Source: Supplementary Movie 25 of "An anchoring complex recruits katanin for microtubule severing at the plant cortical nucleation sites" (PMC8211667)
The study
The authors film fluorescently tagged proteins in living Arabidopsis thaliana to test what the Msd1-Wdr8 protein complex does at microtubule nucleation sites, and how it relates to katanin, the enzyme that cuts microtubules. They compare wild-type plants with mutants.

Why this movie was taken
It belongs to a pair following katanin through cell division in root epidermal cells, one in wild type and one in the wdr8 mutant. This one is most probably the wild type (inferred from the order in the text; no genotype is printed). The single greyscale channel is GFP-KTN1, the GFP-tagged p60 catalytic subunit of katanin; microtubules are not labelled separately. Spinning-disk confocal, primary root of a 3-day-old seedling, each image an average of three z-slices. One frame every 30 s; the printed clock (minutes:seconds) runs from 00:00 to 25:00, with zero set at the beginning of nuclear envelope breakdown. The scale bar is probably 5 µm, as in the matching figure.

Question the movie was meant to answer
Where is katanin in the cell during division, and does its distribution change over time?

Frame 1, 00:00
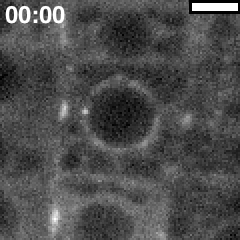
This is an Arabidopsis root epidermal cell entering mitosis, with GFP-KTN1 showing where katanin's catalytic subunit sits. Katanin is an ATP-driven enzyme that cuts microtubules. From other work, plant cells lack centrosomes and nucleate microtubules from γ-tubulin complexes dispersed along existing microtubules and on the nuclear surface; in the interphase cortex, katanin cuts new branches free at these sites. During division the microtubules are rebuilt in order: preprophase band, spindle, then phragmoplast, which builds the new cell wall. The movie asks whether katanin follows these arrays; comparison with wdr8 can test whether Msd1-Wdr8 helps place it.

The cell is at the end of prophase. Katanin is largely excluded from the nucleus and lines its surface as an uneven rim. The rim is strongest on the lower polar face and barely raised on the upper one; the prospindle's polar caps normally form on both, so the two caps are probably unequal here. Two cortical spots flank the nucleus at mid-height, as expected for a preprophase band cut in cross-section, so katanin probably still occupies the band marking the future division site. A separate bright point touches the nuclear rim on one flank; its identity is unclear. The still-sharp exclusion of GFP-KTN1 indicates that the envelope remains largely a barrier, consistent with breakdown only just beginning.

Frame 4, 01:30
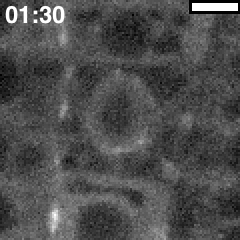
The nuclear envelope is losing its barrier function, and cytoplasmic katanin is entering the former nuclear space. Within about a minute the sharp GFP-KTN1 rim widens inward into a diffuse band, and the dark centre shrinks and fills partway, while the neighbouring cell below keeps its nucleus clearly excluded. By 01:30 the core has regained more than three-quarters of the cytoplasmic level, whereas the surrounding band is clearly brighter than the cytoplasm. The core therefore stands out mainly because katanin is not yet enriched there, although crowded chromosomes may still keep some protein out.

The katanin zone also becomes slightly pointed along the cell's long axis, with its strongest signal on the lower polar face. This fits prospindle microtubules reorganising into a bipolar spindle and starting to invade the nuclear region. Diffusion could explain the filling of the core, but a band above the cytoplasmic level suggests binding, probably to microtubules, which are unlabelled.

Both cortical spots fade but remain, while the neighbour's cortical spot stays bright, so bleaching is an unlikely cause. The preprophase band is probably disassembling, releasing its katanin. The bright point on the nuclear flank fades within the first minute, so it was transient.

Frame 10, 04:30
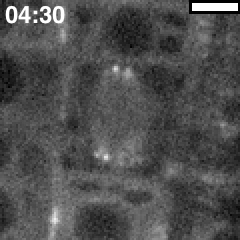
Katanin is now concentrating at the two poles of the forming spindle. A GFP-KTN1 focus appears at each pole within about 30 s, brightens, and by 04:30 each pole carries a pair of foci, with weaker patches beside the lower pair. The foci shift, merge or split between frames, as expected for acentrosomal poles, where many microtubule minus ends gather without one fixed organiser. Katanin is probably recruited to these minus-end-rich regions, where it could free or trim microtubules; cutting itself is not visible. In the interphase cortex Msd1-Wdr8 recruits katanin to nucleation sites, but in mitosis its recruitment appears to be controlled differently [PMC10095862], so that complex need not place it here.

The rim disappears and the core reaches the cytoplasmic level by about 02:00–02:30, then rises above it, leaving a weak, even haze through the slightly elongated spindle region by 04:30. That excess suggests that katanin is binding within the spindle, beyond simple entry, and no dark chromosome plate stands out.

Both cortical spots have faded to about a third of their starting excess, while the neighbour's persists, supporting preprophase band disassembly. Released katanin could feed the poles, but transfer is not shown.

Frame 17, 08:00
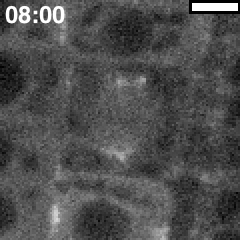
The cell holds a bipolar spindle, probably approaching or in metaphase, with katanin still concentrated at both poles. The poles are broad and constantly remodelled: GFP-KTN1 foci rearrange between frames, with the upper pole going from a close pair to a single weak focus, then three, then two set further apart, while the lower foci finally blend into a shallow wedge. This suggests several microtubule-focusing sites per pole, with katanin perhaps exchanging at them, although foci leaving the focal plane could explain part of the flicker.

The distance between poles falls unevenly from roughly 9 to 8 µm (if the bar is 5 µm), with the clearest step in the last 30 s. Microtubule shortening at the spindle could cause this, but so could spindle tilt. Katanin cutting is not an obvious cause, since Arabidopsis lacking KTN1 was reported to keep normal spindle size [PMC5443160].

Between the poles katanin is a weak haze that becomes slightly dimmer at the equator than in the half-spindles, without a midzone band, so no phragmoplast pattern has appeared yet. With chromosomes unlabelled, anaphase onset cannot be judged.

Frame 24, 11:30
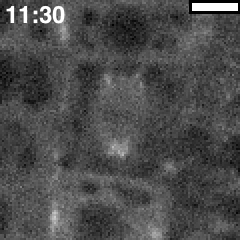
The spindle is still bipolar and has not lengthened, so the cell is most probably in metaphase. Katanin's pole foci stay about 7–8 µm apart, closest near 09:30–10:00, so the shortening noted earlier has largely levelled off, and neither pole separation nor a midzone phragmoplast band is visible.

Katanin keeps redistributing within each pole. GFP-KTN1 fades at the lower pole by 09:00, returns as a ragged V-shaped cluster and condenses into a compact patch by 11:30. At the upper pole, two foci close together at 10:30 spread to about 3.5 µm apart and weaken. The poles therefore change independently, as expected if minus-end clusters of separate microtubule bundles merge or splay without a centrosome, though spindle tilt could contribute.

The haze is weaker midway between the poles throughout this interval, with roughly a third less excess over the cytoplasm than in the half-spindles. Because this persists from frame to frame, it is probably real: aligned chromosomes at the metaphase plate may exclude katanin, or katanin may favour the minus-end-rich half-spindles.

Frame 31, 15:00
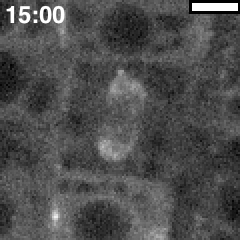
The spindle is probably entering anaphase. The pole foci sit only about 7 µm apart through 13:00, then step to about 8 µm by 13:30, and the outer ends of the katanin signal move from about 8.4 µm apart to nearly 10 µm by 14:30, while the spindle narrows. The weak equatorial gap in the haze is deepest at 12:30–13:00 and partly fills at 13:30, in step with pole separation. This is what chromosomes leaving the metaphase plate could produce, although reorientation could contribute, and without labelled chromosomes their separation cannot be confirmed.

Katanin also changes from scattered foci to continuous polar caps. The lower pole still has two separate GFP-KTN1 foci at 12:30, but by 14:30 they broaden into a patch, then a crescent open toward the equator. The upper foci gather into an oblique streak, then a pointed cap with arms running down the spindle's sides. Katanin is probably following microtubule minus ends drawn poleward as half-spindles shorten. Separating chromosomes could also shape the crescents by exclusion. Its cutting may not be needed, since spindles without KTN1 look normal through anaphase in other work [PMC5443160].

Katanin forms no midzone band yet, so a phragmoplast is not evident.

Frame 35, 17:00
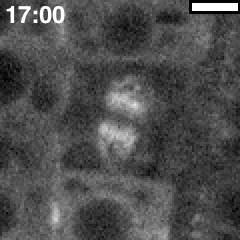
The cell has passed through anaphase and is probably building its early phragmoplast, with katanin moving from the old poles to the half-arrays facing the equator. By 15:30 GFP-KTN1 spreads from the polar caps into both half-spindles, and by 16:00 a dark gap divides them. The equator-facing sides then brighten, giving two parallel bands about 3.6 µm apart by 17:00, while the upper pole's pointed tip fades. The outer ends draw in only from nearly 10 to about 8.5 µm, much less than the shift in peak signal, so this is mainly redistribution within the spindle remnant.

The gap probably marks the midzone, where phragmoplast plus ends meet and the cell plate will assemble. In other work, katanin works at the phragmoplast's distal, minus-end zone, where the microtubule-associated proteins CORD4 and CORD5 confine it [PMC10095862]; its position on both sides of the gap fits this. Cutting there could release or trim microtubules, but is not visible.

Small dark areas poleward of the bands, visible in the upper half from 16:00 and later as a notch in the lower half, may be separated chromosomes excluding katanin, supporting the earlier anaphase reading.

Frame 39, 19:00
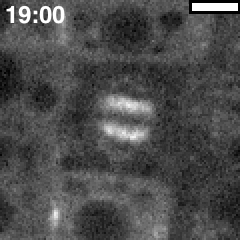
The cell now has a young, disc-shaped phragmoplast that is compacting and beginning to widen. From 17:30, katanin sharpens into two brighter parallel bands on either side of the midzone, while its weaker arms toward the old poles fade, leaving only faint arcs by 19:00. This is what spindle-remnant disassembly would look like as microtubules shift into the phragmoplast, although release of katanin alone could also dim the arms.

The bands lengthen from about 4.5 to 5.4 µm, mostly in the last 30 s, extending at their edges, so new microtubules are probably being added at the rim. Their spacing narrows from about 3.6 to 2.9 µm, mostly after 17:30, perhaps because microtubules on each side shorten or nucleate nearer the midzone. In other work, plants lacking KTN1 expand their phragmoplasts more slowly [PMC5443160], so katanin promotes this growth; cutting is not visible here.

GFP-KTN1 still fills the band centres, so the phragmoplast has not hollowed into a ring. The midzone remains comparatively katanin-poor, consistent with a position away from the overlapping plus ends.

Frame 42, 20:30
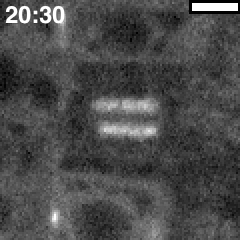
The phragmoplast is expanding toward the side walls while turning into line with the cell's division plane. Katanin's two bands lengthen at both edges, from about 5.5 to 7.3 µm on the upper side and 6.5 µm on the lower, roughly 0.3–0.6 µm per minute at each edge. Their spacing narrows only a little more, from about 2.9 to 2.6 µm, so the earlier compaction is slowing and growth is now mainly sideways. Katanin is probably incorporated with new microtubules at the rim.

The bands also lose their tilt, and the bowed lower one straightens, leaving them nearly perpendicular to the cell's long axis. Cytoskeletal links to the cortical division site could guide this, but they are not labelled.

The last spindle remnant disappears: a thin GFP-KTN1 arc still reaches toward the lower pole at 19:30, shrinks to a patch at 20:00 and is gone by 20:30. The upper band looks slightly dimmer and has a narrow break at 20:30, but katanin still occupies both centres, so hollowing into a ring is not established.

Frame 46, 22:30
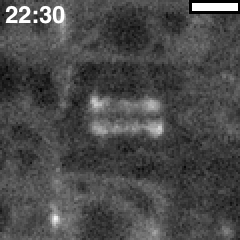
The phragmoplast is beginning to change from a filled disc into a ring. From 21:30, katanin thins through the middle of both bands but stays bright at their edges, so by 22:30 the section shows four edge clusters joined by weak bridges. The bright edges argue against bleaching. Microtubules are probably disassembling where the central cell plate has begun to mature, while new ones nucleate at the rim. In other work, this turnover drives outward growth, and katanin there may sever or release microtubules; katanin leaving intact central microtubules would look similar.

Expansion is uneven: the lower band lengthens from about 6.5 to 7.9 µm, one edge advancing before the other, while the upper grows only slightly, to about 7.7 µm. The two half-arrays are now closely matched, with the katanin-poor midzone still between them, narrowed little if at all.

The leading edge remains short of the side walls, and residual central signal shows that hollowing is incomplete.

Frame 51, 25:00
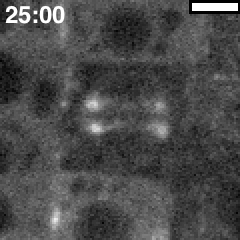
The phragmoplast has become a ring in all but a few central remnants, and it is still expanding toward the side walls. Katanin in the middle of both half-arrays falls nearly in step, to between a quarter and a third of the edge level by 24:00. The lower half keeps a thin, oblique GFP-KTN1 strand from one edge cluster, probably on residual microtubules, while the upper keeps a faint remnant nearer the opposite edge. The four remaining clusters are what a paired ring looks like in section. This extends the earlier hollowing, as microtubules are probably lost over the maturing plate and nucleated at the rim.

The clusters move outward, taking both half-arrays to about 9 µm across. Each edge advances roughly 0.2 µm per minute, slower than before 20:30. The halves stay about 2.5 µm apart, so katanin remains displaced from the plus-end midzone, consistent with action in the distal, minus-end zone, though cutting is not shown.

The edges remain about 2 µm from the side walls, so cytokinesis is unfinished; no clear katanin rim marks daughter nuclei yet. A small katanin point brightens at one side wall at 23:00 and persists, about half a micrometre from a former preprophase-band spot; it may belong to this cell's cortex or its neighbour's. Overall, katanin's distribution follows the successive division arrays.

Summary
Plant cells divide without centrosomes, building successive microtubule arrays from dispersed nucleation sites. Katanin, known to cut microtubules and release new ones, changed place as the arrays changed in this root cell. At 00:00, GFP-KTN1 lined the nucleus and two cortical spots, probably the preprophase band in section. The nuclear rim dissolved and the nuclear space filled by about 03:30, while the cortical spots faded. By 04:30 katanin formed foci at both spindle poles, which kept rearranging through probable metaphase. Between about 13:00 and 14:30 the poles moved apart slightly, and by 15:00 the foci had become caps, suggesting anaphase. From 15:30 katanin spread toward the equator, and by 17:00 it formed two bands flanking a katanin-poor midzone, the early phragmoplast. These compacted, then widened, fastest from about 18:30 to 20:30. From about 21:30 their centres thinned, leaving four edge clusters by 25:00, a nearly complete paired ring in section. Central microtubules were probably lost while new ones formed at the rim. The ring had not reached the side walls.

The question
The movie answers this clearly for distribution in one cell: katanin's location changes repeatedly during division. It occupies the nuclear surface and probable preprophase band (00:00), the spindle poles (04:30–15:00, for example 08:00), both phragmoplast halves outside the midzone (17:00–20:30), and finally the expanding rim (22:30–25:00). This fits enrichment in minus-end-rich zones. The mechanism is answered only partly, because microtubules, γ-tubulin and Msd1-Wdr8 are unlabelled and cutting is not visible; which mitotic sites attract katanin was still undetermined in a later review, which credits CORD4 and CORD5 with confining it to the distal phragmoplast [PMC10095862]. In the next movie of the series, taken to be its pair, katanin also marks the cortical spots, nuclear rim, both poles, both phragmoplast halves and their edges. If one of the two is the wdr8 mutant, Wdr8 is not needed for any of these placements, whichever movie it is. This agrees with the same review's view that mitotic recruitment is regulated differently from the interphase cortex. The genotype here is inferred, and one cell of each cannot show variability or differences in amount.

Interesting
First, katanin at each pole forms several foci that merge and separate independently (04:30–12:30). Poles may contain separate minus-end clusters; I am moderately sure, since focal drift could mimic this. Fast volumetric imaging with microtubule and γ-tubulin markers would test it.

Second, the spindle's katanin haze is weaker at the equator through probable metaphase, most clearly at 12:30–13:00, and this gap partly fills at 13:30 just as the poles step apart. Aligned chromosomes may exclude katanin and then leave at anaphase onset. Confidence is moderate, because fewer minus ends at the equator or spindle tilt could contribute. Filming GFP-KTN1 with a histone marker would test it.

Third, a small cortical point brightens at 23:00 and persists to 25:00, about half a micrometre from one former preprophase-band spot but level with the upper half-array rather than the midzone. It could mark microtubules near the division site, awaiting the phragmoplast, but may belong to an adjacent cell. Confidence is low. Longer filming with a membrane label and a division-site marker such as POK1 or TANGLED would distinguish these.

